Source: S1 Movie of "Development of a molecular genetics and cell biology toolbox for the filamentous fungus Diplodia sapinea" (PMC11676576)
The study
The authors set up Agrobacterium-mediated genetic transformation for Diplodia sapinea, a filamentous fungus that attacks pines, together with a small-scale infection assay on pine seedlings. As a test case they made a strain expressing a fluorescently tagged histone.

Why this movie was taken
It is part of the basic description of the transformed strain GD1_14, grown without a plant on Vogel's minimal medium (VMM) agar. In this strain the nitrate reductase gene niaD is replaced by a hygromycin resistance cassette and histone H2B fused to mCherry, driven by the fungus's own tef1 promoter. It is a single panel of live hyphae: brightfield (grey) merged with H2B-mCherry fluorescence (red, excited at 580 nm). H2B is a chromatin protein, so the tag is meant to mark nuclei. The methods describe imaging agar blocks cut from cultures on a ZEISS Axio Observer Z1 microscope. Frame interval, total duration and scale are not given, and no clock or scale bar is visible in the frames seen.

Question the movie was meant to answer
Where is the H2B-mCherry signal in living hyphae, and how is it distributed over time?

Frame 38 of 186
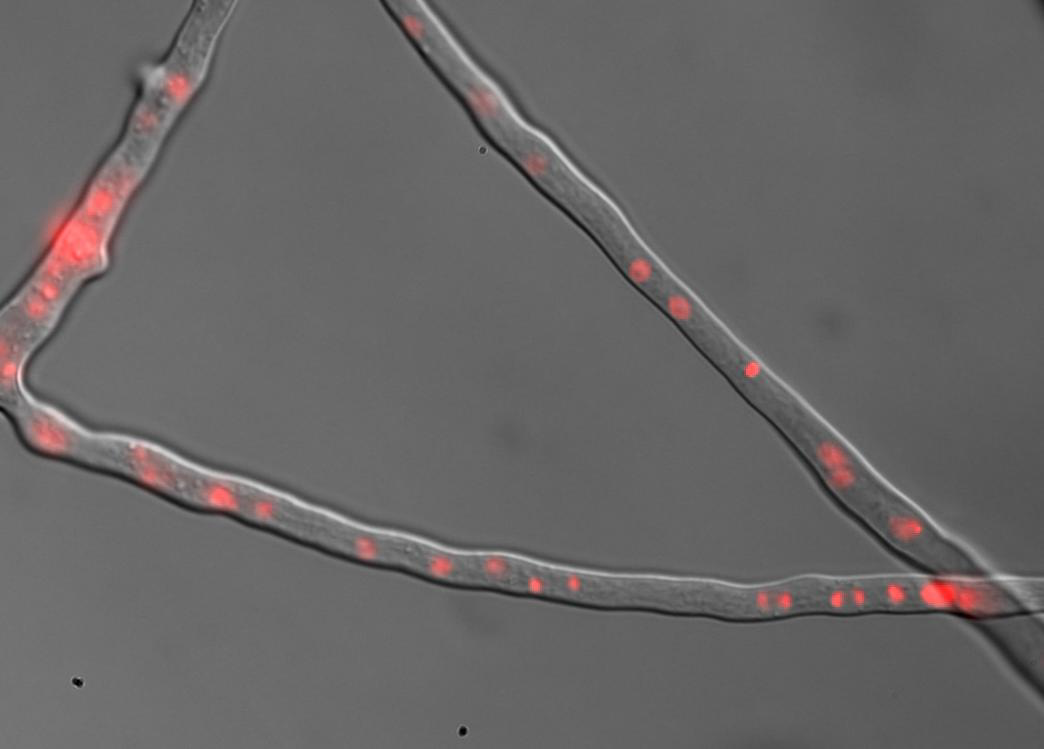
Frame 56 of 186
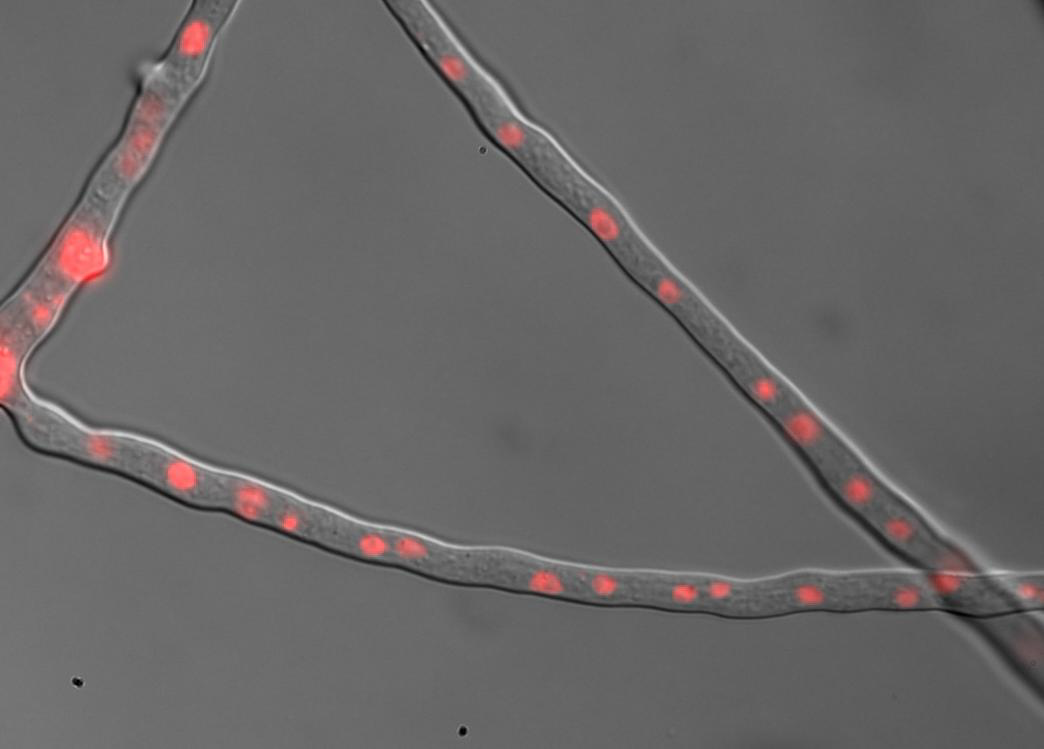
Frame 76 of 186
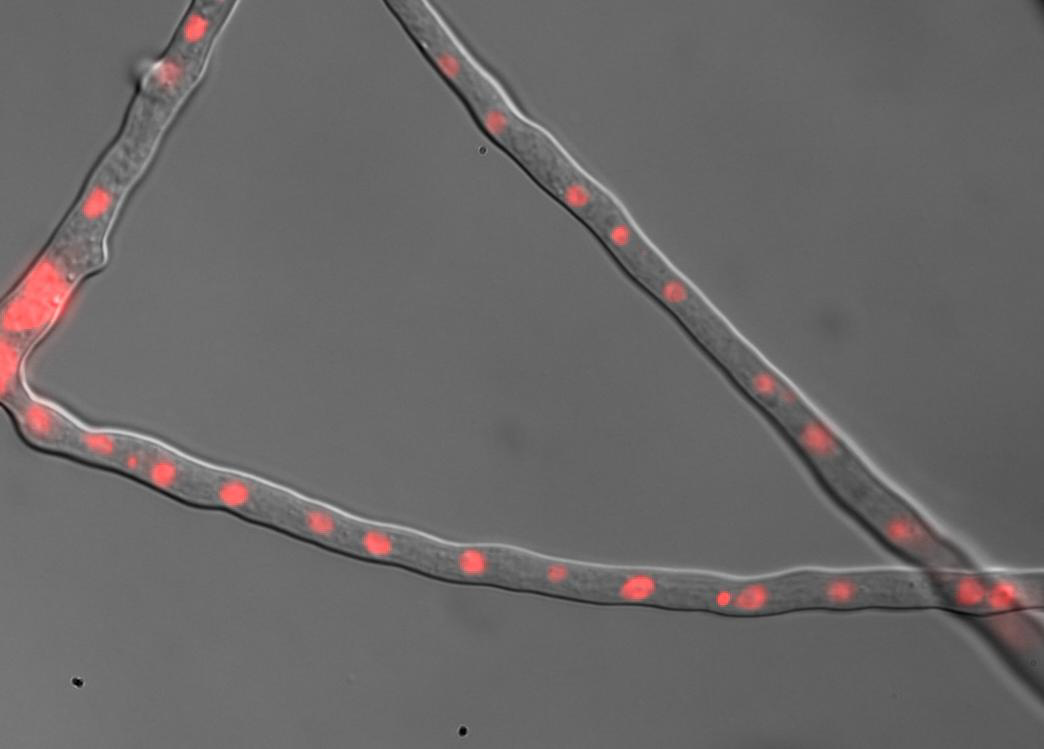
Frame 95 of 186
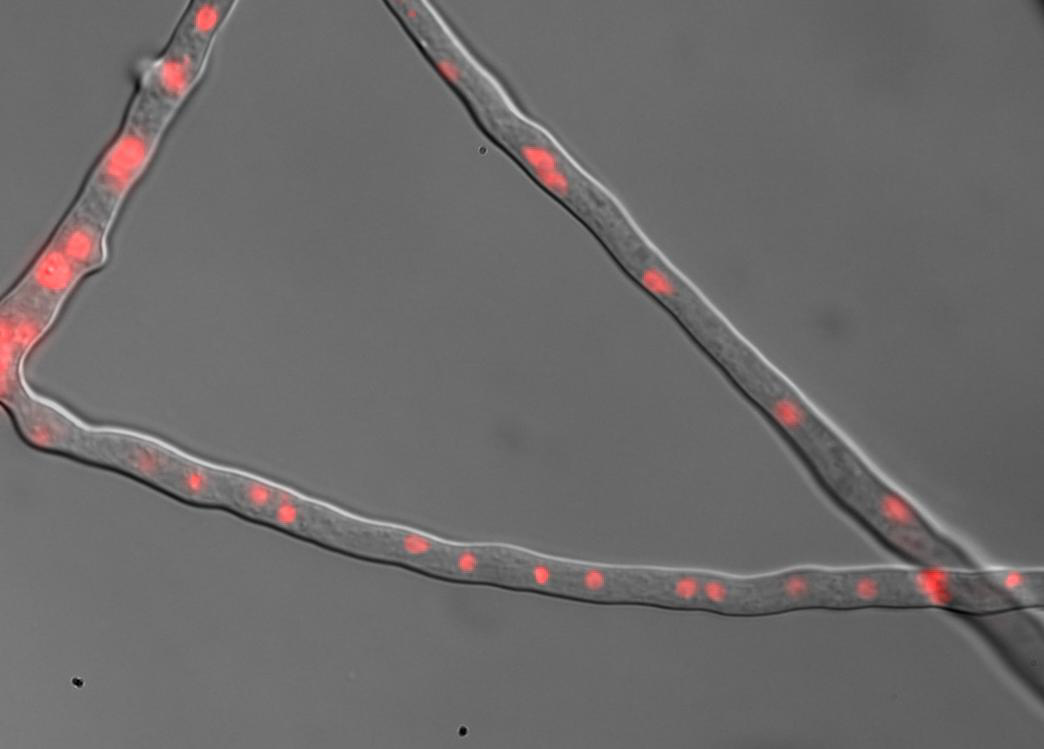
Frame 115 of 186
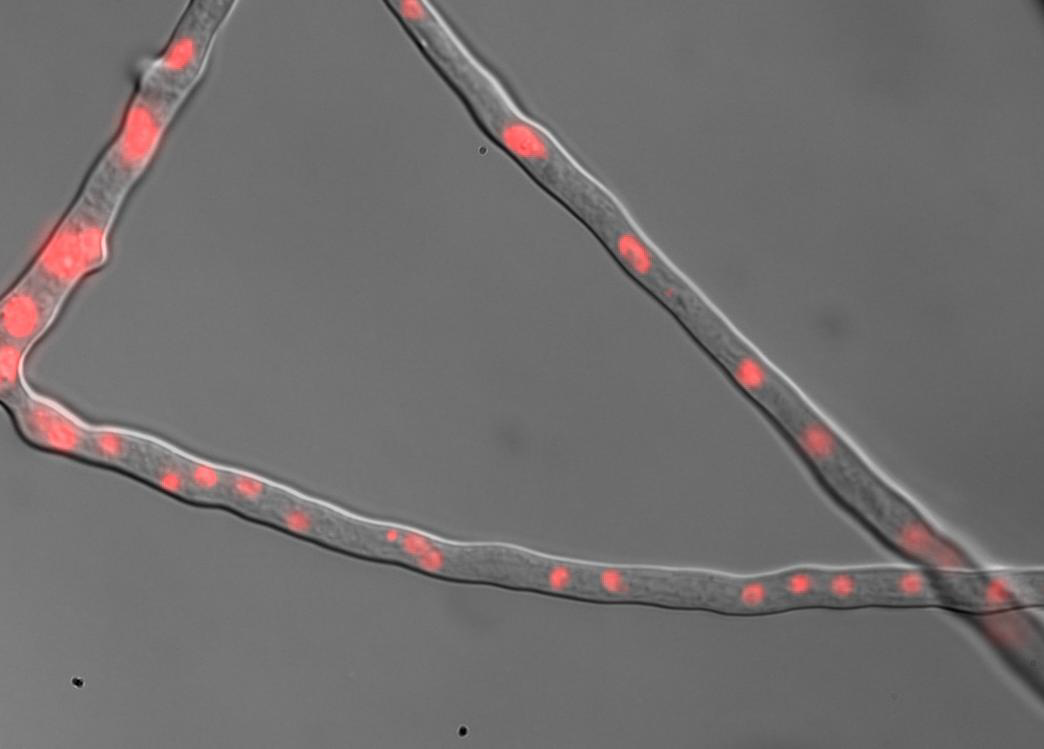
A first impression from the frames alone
Recurring parasynchronous nuclear division waves, out of phase between two crossing hyphae. Seen: branch nuclei change from large and round to small and sharp, often in close pairs, near frames 38, 93 and 156. This spacing is fairly regular. The two later waves start tipward, and frame 157 catches a mixed state with small bodies near the crossing and near the bend but large ones between. The neighbouring hypha shows small nuclei at other times, near frames 12, 62 and 130-134, roughly half a cycle away. Established: parasynchronous mitosis in shared cytoplasm is known in Aspergillus nidulans. Inference: each hypha keeps its own nuclear clock, and a tip-to-rear signal or nuclear age gradient sets the wave. The background describes H2B only as a nuclear marker, so the cycle is an unstated result. Confidence is high for the frame 93 wave and moderate for the rest, because passing nuclei, unpacking clusters and focus can mimic division.

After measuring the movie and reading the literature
Nuclei along one fungal hypha divide nearly together
In a pine-killing fungus, nuclei along one growing hypha divided within a few frames of each other on at least two occasions, while those in a neighbouring hypha did not divide at those times.

What could not be shown comes first. There is one movie, two hyphae, no frame interval and no spindle marker. The tip-to-rear order came out against the claim in the last wave, and two of three neighbour events fail the pair test.

What holds is that most nuclei along the branch divide within a few frames of one another, clearly on 2 of 3 named occasions. Around frames 91-95 signal per nucleus halves (x0.50), area falls to x0.63, the count rises x1.49 and the total is nearly conserved (x0.91). The neighbour (x1.18) and parent stem (x1.16) do not fall, so a lamp or whole-field focus change is excluded. Three of six large nuclei are followed cleanly to pairs; two more give three bodies of uncertain parentage. Around 155-160 signal again halves (x0.55) with the neighbour flat (x1.01), and two nuclei are followed cleanly to pairs, two more probably. But here the count hardly rises (x1.09), the total falls to x0.67, and drift reaches 130 px/frame. The event at 38 shows pairs in the tipward half only, while focus was changing.

An automatic one-becomes-two search finds 13 of 69 nucleus-frames in these two waves against 43 of 657 in quiet windows. It also fires more after wave 2, so it supports division only weakly.

Direction is unsettled. In the last wave a tipward pair appears at 155, bodies near the bend are small by 157, and two nuclei between divide at 158 and 160. The first reader saw this mixed state correctly, but it argues against a plain tip-to-rear wave. Clusters unpacking at the bend could imitate the early rear end. At 92 the nucleus nearest the crossing divides after some behind it.

Phase: the neighbour did not divide with the branch in 2 of 2 clear waves. That is seen. A clock of its own, half a cycle away, is inferred: its ~11 event is sound, but ~62 is weak and ~128 is mixed with inflow of small nuclei behind a giant body.

One branch wave of two left the parent stem unchanged; in the other the stem fell too (x0.69).

The source paper uses the movie only to show many nuclei per compartment, and Figs 4 and 6 are stills. Near-synchronous mitosis is known in A. oryzae with H2B-GFP and in A. nidulans. I found no report for Diplodia or its family. So this is a new species for a known behaviour; cause and wave direction remain untested.

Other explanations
1) Focus or exposure: ~0.03 for waves 2 and 3 (neighbour shows no fall; brightfield sharpness flat after ~50); ~0.3 for wave 1, where sharpness changes.
2) Flow bringing in small nuclei: ~0.04 for wave 2 (pairs form in place). For wave 3, a part-cause of the falling total and apparent front, ~0.4; as sole cause ~0.08, since nuclei are followed to pairs. For the neighbour's ~128 event, ~0.5 as main cause: small nuclei follow a giant body at ~50 px/frame and the pair test is at control level.
3) Clusters unpacking: ~0.5 for the stem and bend at ~157, which also weakens the 'rear end divided early' reading; ~0.05 for single round branch nuclei.
4) Photodamage or general condensation: ~0.03; pairs form and size recovers.
5) Near-synchrony with local scatter and no travelling order: ~0.5 across both clear waves. Two-ended convergence in wave 3: ~0.35.

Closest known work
Nearest: PMC7275602 (Yasui 2020, opened). H2B-GFP time-lapse in Aspergillus oryzae shows condensation and synchronous mitosis within 5 min in tip compartments, and states synchronous division in a compartment is known in A. nidulans. Same: tagged H2B, near-synchronous doubling along a hypha. Left as new: the species, and a same-field neighbour not dividing at those times; the order of division is not settled here.
PMC7600787 (Syncytia in Fungi, opened): A. nidulans 'parasynchronous mitotic wave', and cites Rosenberger & Kessel 1967, 'Synchrony of nuclear replication in individual hyphae', whose title already implies per-hypha synchrony; the primary was not opened.
PMC12456952 (opened): synchronised division with >200 nuclei in A. oryzae.
PMC6775453 (Phytophthora, opened): nuclear movement; no synchrony in the passages read.
Searches for Diplodia and Botryosphaeriaceae nuclear division returned nothing relevant.

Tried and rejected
Tip-to-rear order in wave 3: my own first reading, rejected on re-checking, because the bend end is small at 157 before the middle divides at 158 and 160. One continuous wave through branch, stem and neighbour: rejected, stem shows no fall at 91-102. Fixed-position front timing: noisy (wave 2 bins 89-94, wave 3 bins 155-157, not monotone) and biased by flow. First neighbour centreline was wrong and its strips discarded, redrawn in a check. Automatic pair test: only about 3x enriched, fails for two neighbour events. Quiet control windows gave rising branch values, x1.15 and x1.35.

